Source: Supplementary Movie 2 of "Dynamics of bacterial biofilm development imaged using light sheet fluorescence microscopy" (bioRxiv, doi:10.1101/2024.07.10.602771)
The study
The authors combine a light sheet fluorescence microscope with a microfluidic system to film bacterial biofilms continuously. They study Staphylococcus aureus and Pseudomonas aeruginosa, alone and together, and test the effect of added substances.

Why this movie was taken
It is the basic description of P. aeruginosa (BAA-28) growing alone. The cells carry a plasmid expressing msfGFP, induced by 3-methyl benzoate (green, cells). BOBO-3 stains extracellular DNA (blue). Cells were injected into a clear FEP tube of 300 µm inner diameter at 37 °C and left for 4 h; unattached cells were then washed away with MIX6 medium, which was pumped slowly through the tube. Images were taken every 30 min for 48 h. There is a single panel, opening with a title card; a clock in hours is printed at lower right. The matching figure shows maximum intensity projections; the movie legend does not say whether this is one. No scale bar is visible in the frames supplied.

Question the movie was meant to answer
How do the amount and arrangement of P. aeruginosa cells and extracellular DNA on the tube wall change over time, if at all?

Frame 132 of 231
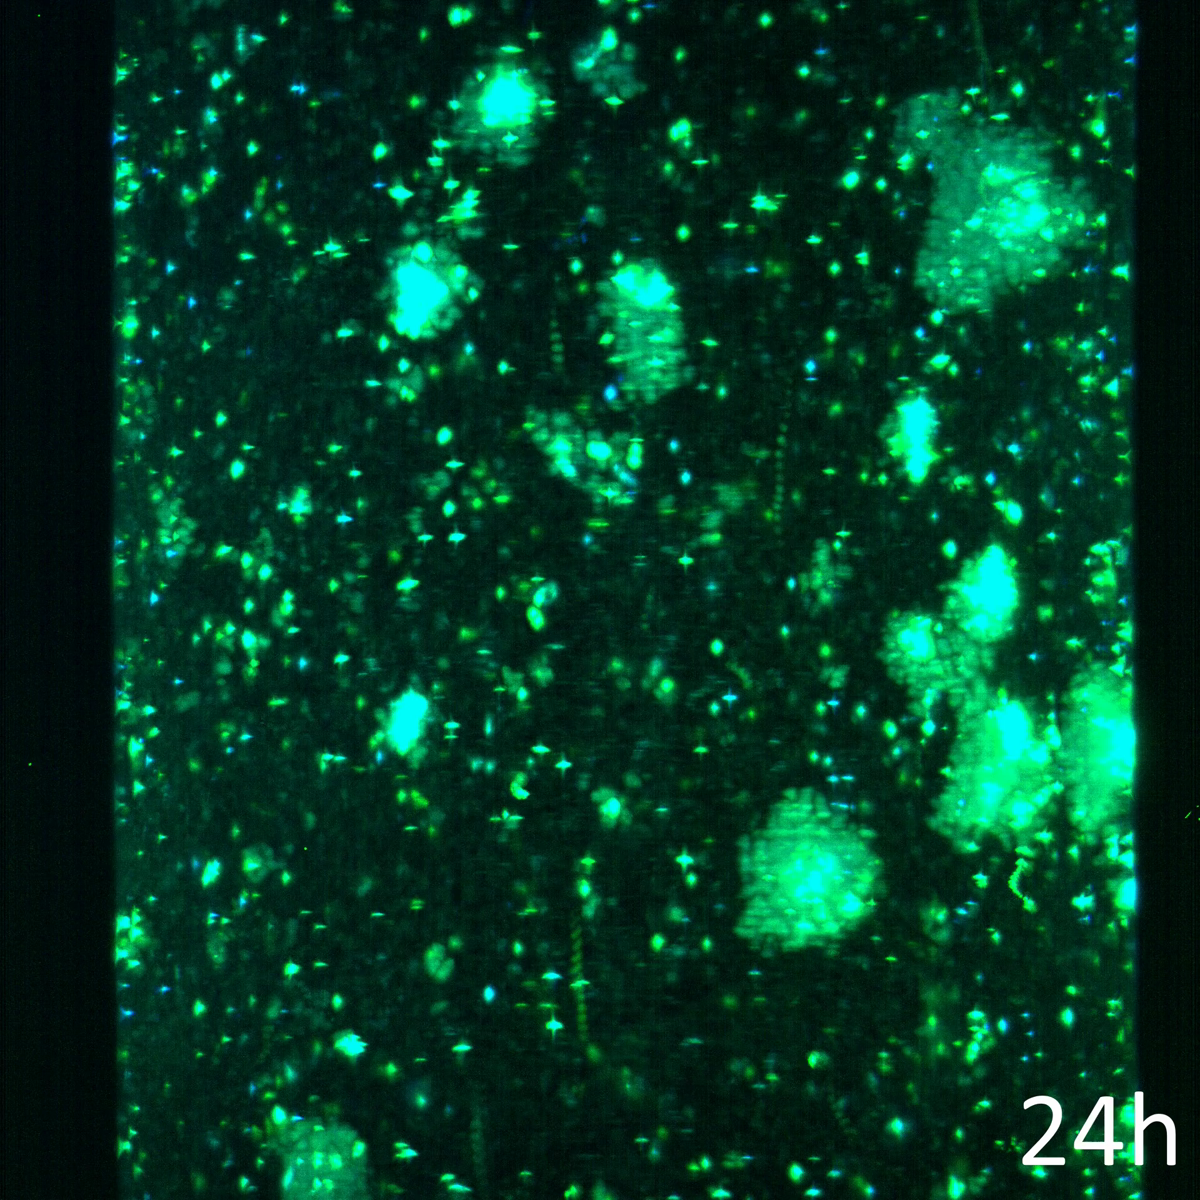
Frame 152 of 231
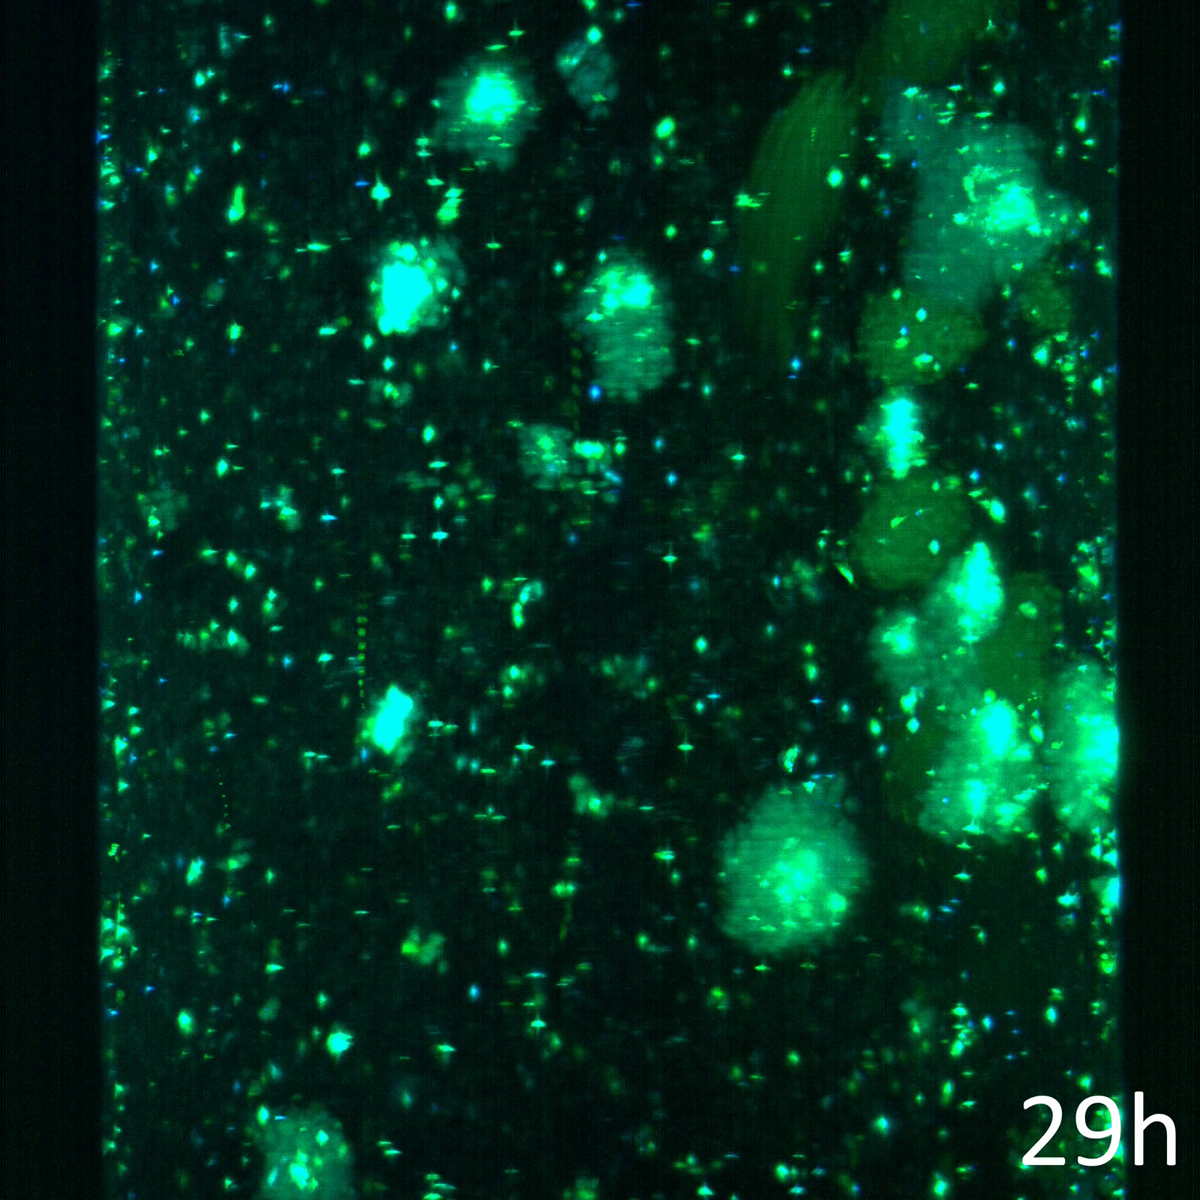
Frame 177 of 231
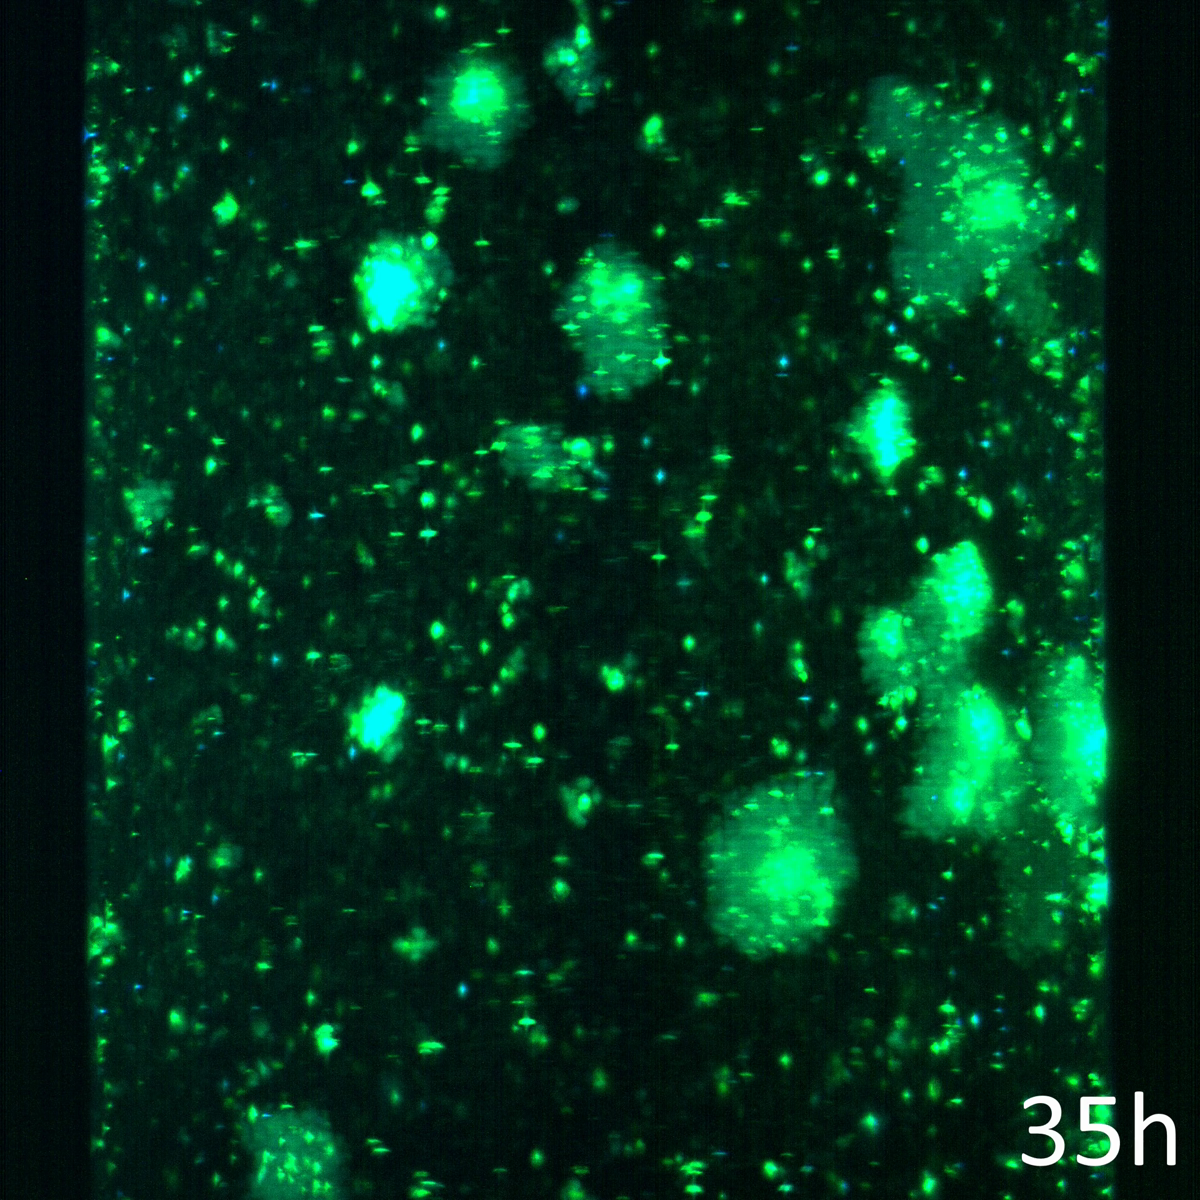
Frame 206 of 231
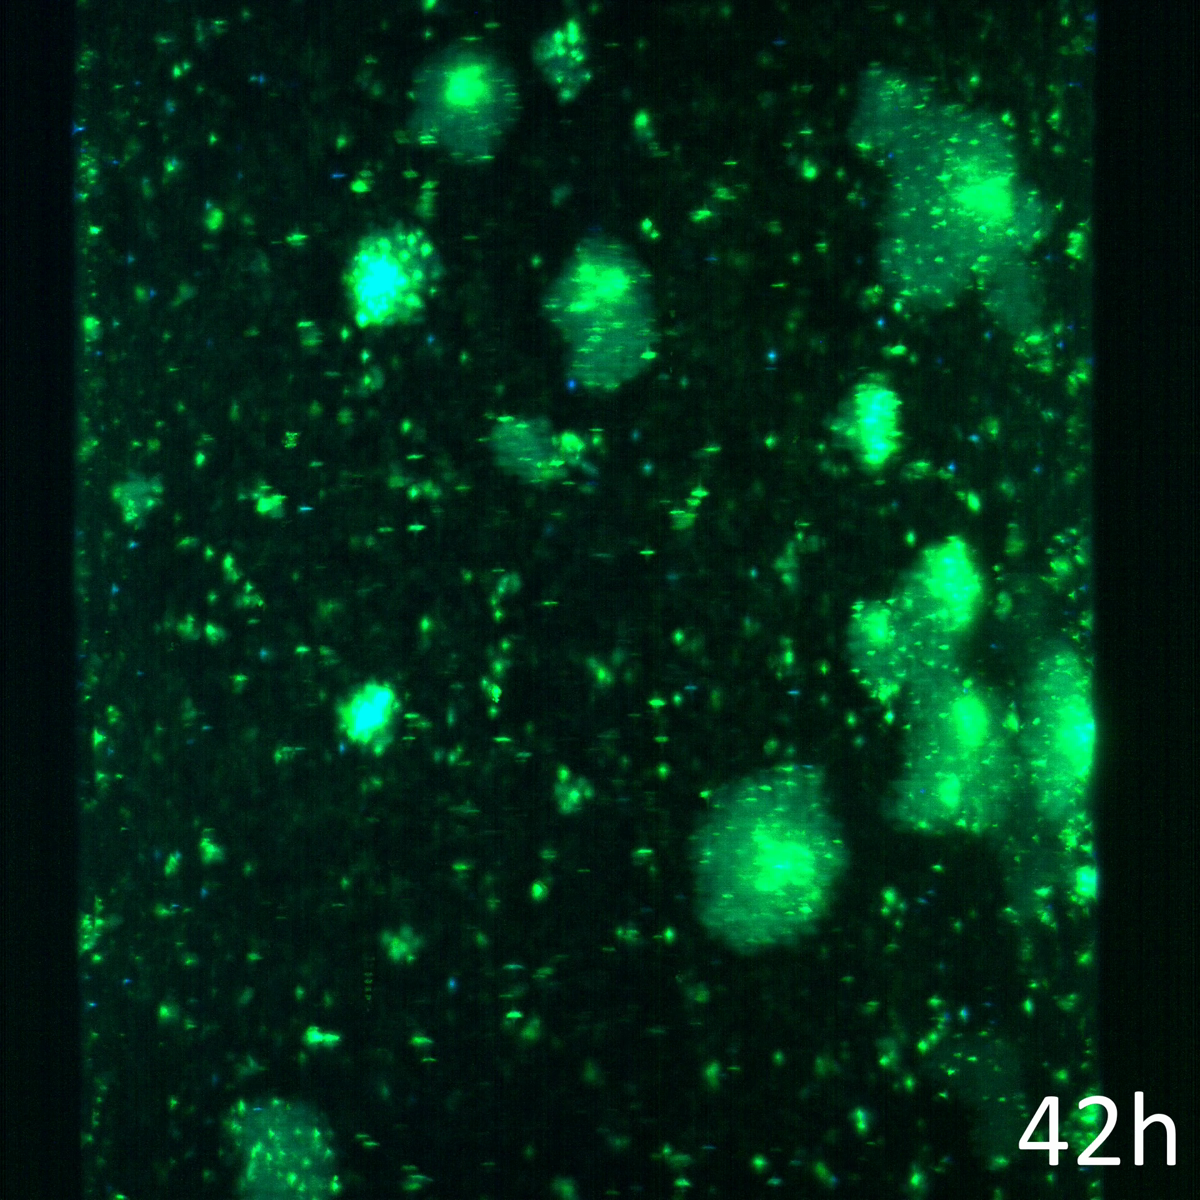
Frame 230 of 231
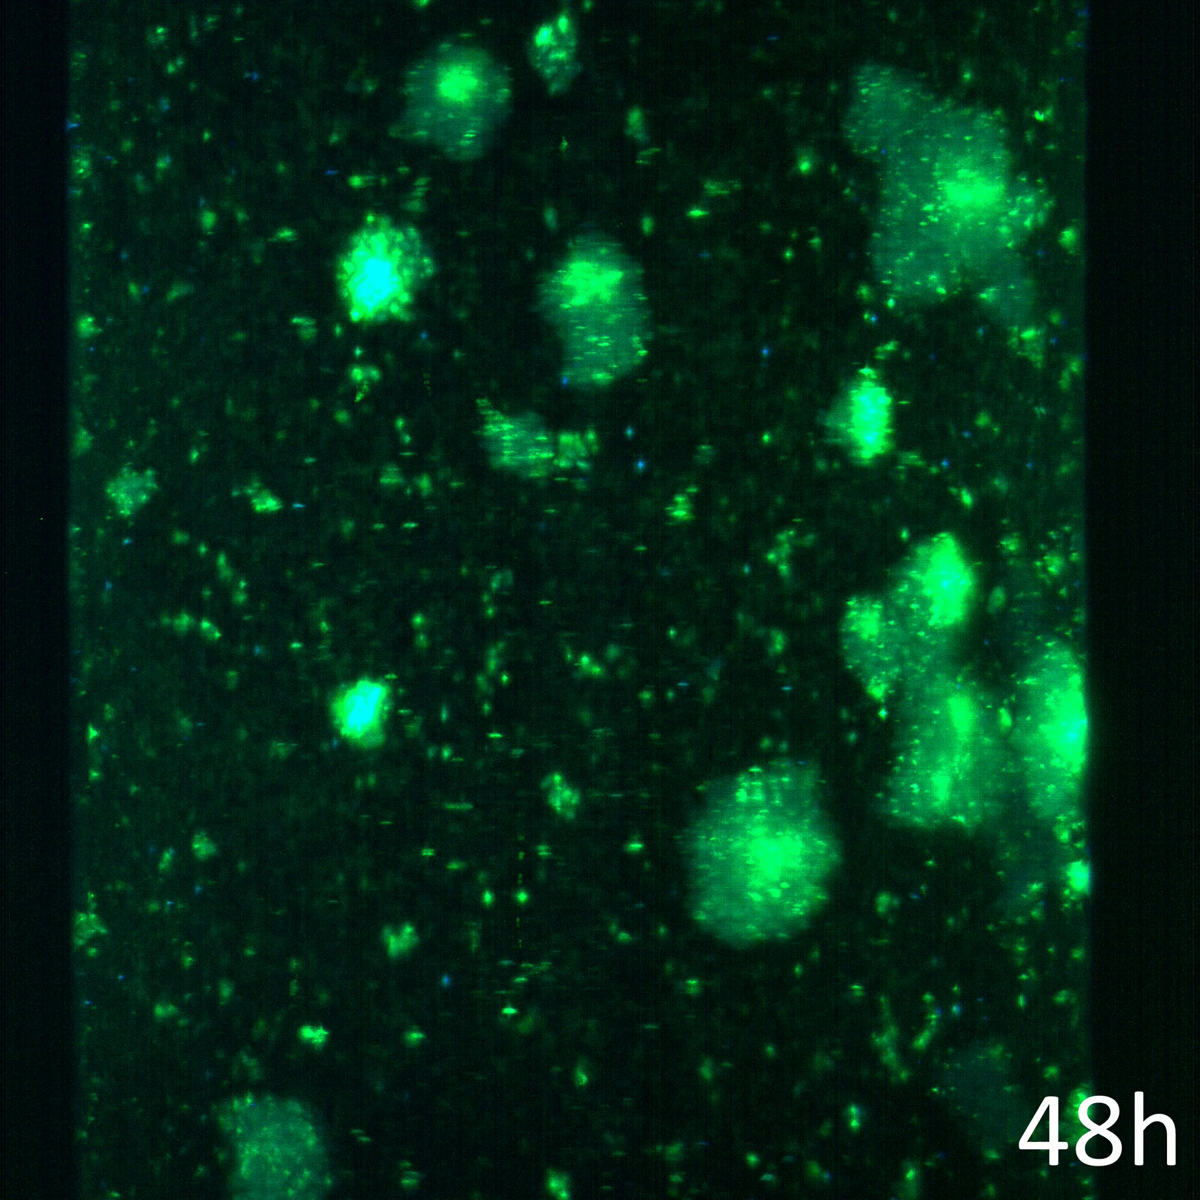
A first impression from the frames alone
Smooth msfGFP-only flocs form a second kind of material, and some lodge for many hours. Seen: from 28-29 h, smooth patches of about 30 µm or more show msfGFP with little BOBO-3 and no resolved granules. The anchored colonies are granular and carry both signals, and the feathery objects at 27 h also carry both. Most patches leave within an hour or so, but one stays from 29 to 48 h, one from 33 h with fading, and one from 41 h. Inference: these could be low-density gel with live cells, young DNA-poor biofilm from upstream, or matrix holding msfGFP released by lysed cells. Secreted fluorescent products or blur from motion or defocus could also give a smooth haze.

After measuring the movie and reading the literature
Drifting low-DNA-stain patches lodge beside biofilm colonies
In one filmed tube, green Pseudomonas patches carrying roughly half the DNA-stain signal of anchored colonies drift past for about six hours, and two of them stick beside older colonies and come close to the colonies' colour by 48 h; whether the passing patches are made of cells was not tested.

What is missing comes first. No single plane, polysaccharide stain, plasmid-free channel or second DNA-stained P. aeruginosa movie is available, so whether the passing patches are cells or gel was not tested directly.

What is seen is a bout. From about 28 to 33 h, patches of up to about 35 µm appear between one 30-min timepoint and the next on the colony-bearing side of the tube, many drawn out along its axis. Of 28 large transient regions, 20 fall in this bout and have a BOBO-3/msfGFP display ratio of 0.24-0.38; the five before it have 0.58-0.73, and three later ones are intermediate, 0.40-0.48. Several regions can belong to one body. At equal green in frame 152, 3 of 3 patches read 0.34-0.37 and 4 of 4 anchored colonies 0.58-0.67. Motion does not explain this, because patch A, which stuck, is low too. Blue is reduced, not absent. Nor is low blue unique: sampled wall areas reach 0.31-0.36 by 48 h.

A lasting second, smooth material is not established. The patches are as fine-textured as two of four colonies and smoother than the other two. Of two low-blue patches that lodged, A goes from 0.37 to 0.54 as its neighbour falls from 0.67 to 0.52. Most of B reaches 0.49 beside 0.50, though its few brightest pixels stay at 0.37. A gains blue; B only loses green. The third lodged patch, C, came at 41 h. It looks bluish and its increments agree, but its few brighter pixels read 0.35-0.38, so its class is unsettled.

The paper's 48 h visible-light panel is granular, by eye, at all three lodged positions. The only isolated one is C, which is not part of the bout; A and B abut dense colonies. This favours cell aggregates but does not prove it for the low-blue patches. I put aggregates poor in accessible DNA at about 55%, with late staining and gel next. Origin, viability and cause are inferred.

The text does not mention these patches; Fig. 4 skips the bout and shows the lodged ones unremarked, and Fig. 5 predates them. The nearest opened paper, PMC10382557, already describes P. aeruginosa aggregates with little and with abundant DNA stain in batch culture. What remains new is small: in one tube, low-stain patches filmed passing, and two lodging beside stain-rich colonies and changing towards their colour.

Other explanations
1. Low-density gel or matrix holding msfGFP, with or without cells. For: diffuse look, smoother than 2 of 4 colonies, no plane or visible-light image of a passing patch. Against: lysis should also release DNA, yet blue is low; granular material at the lodged sites at 48 h. About 17%.

2. Same biofilm as the colonies, only less stained on arrival. Dye in the flowing medium is implied for S. aureus but not stated for this run. For: A's blue rises fastest in its first hours. Against: fragments at 27 h already have 0.67-0.73; B gains no blue. About 18%.

3. Motion or sequential channels as cause of the colour. For: streaked outlines; motion may shape the smoothness of passing patches. Against: static A is low too; moving objects at 27 h are not. About 4%.

4. Secreted fluorescent product. For: no blank channel exists. Against: sharp-edged, discrete, carried bodies. About 6%.

5. Projection hides weak blue. It biases increments; absolute matched-green values still differ (0.34-0.37 against 0.58-0.67). It can alter size, not direction.

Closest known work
PMC10382557 (opened), nearest: P. aeruginosa PAO1 makes two kinds of suspended aggregate, exponential-phase ones held by Psl with little eDNA and few dead cells, and stationary-phase ones stained for eDNA/dead cells. Same: suspended material differing in DNA stain. Differs: batch culture, no flow, no lodging; aggregates shown to be cells and Psl tested, neither of which holds here. Left as new: low-stain patches filmed passing, and two lodging beside colonies with richer stain, in one tube.

PMC2677461 (opened): GFP P. aeruginosa with BOBO-3; suspended aggregates of viable cells in a DNA matrix; large aggregates in effluent of a starved flow biofilm. Differs: its aggregates do show DNA; lodging not followed.

PMC2654510 (opened): eDNA and dead cells concentrate in Psl-free centres of attached microcolonies before dispersal. Differs: attached colonies only.

PMC4538384 (abstract only): a free floc sticks to a pillar under flow and forms streamers. Differs: no DNA comparison.

PMC3221681 (abstract only): non-attached aggregates resemble surface biofilm.

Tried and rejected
- Increment ratios alone are biased in a maximum projection; one of three 27 h feathery regions read 0.47 there, against 0.69 and 0.75, while absolute values for that frame are 0.67-0.73.
- Smoothness as a marker: fails against 2 of 4 colonies, holds against 2 of 4.
- Small moving objects as a single-cell bleed-through floor: ratio fell 0.56 to about 0.3 over time and wall cells contaminate it, so no GFP-only control exists.
- First matched-green script gave no output, rerun as a check.
- Not run, call budget nearly spent: matched-green test of C at a lower window; numerical overlay of Fig. 4c (positions compared by eye).
- Literature searches: no filmed lodging with a DNA comparison found; titles and abstracts only.

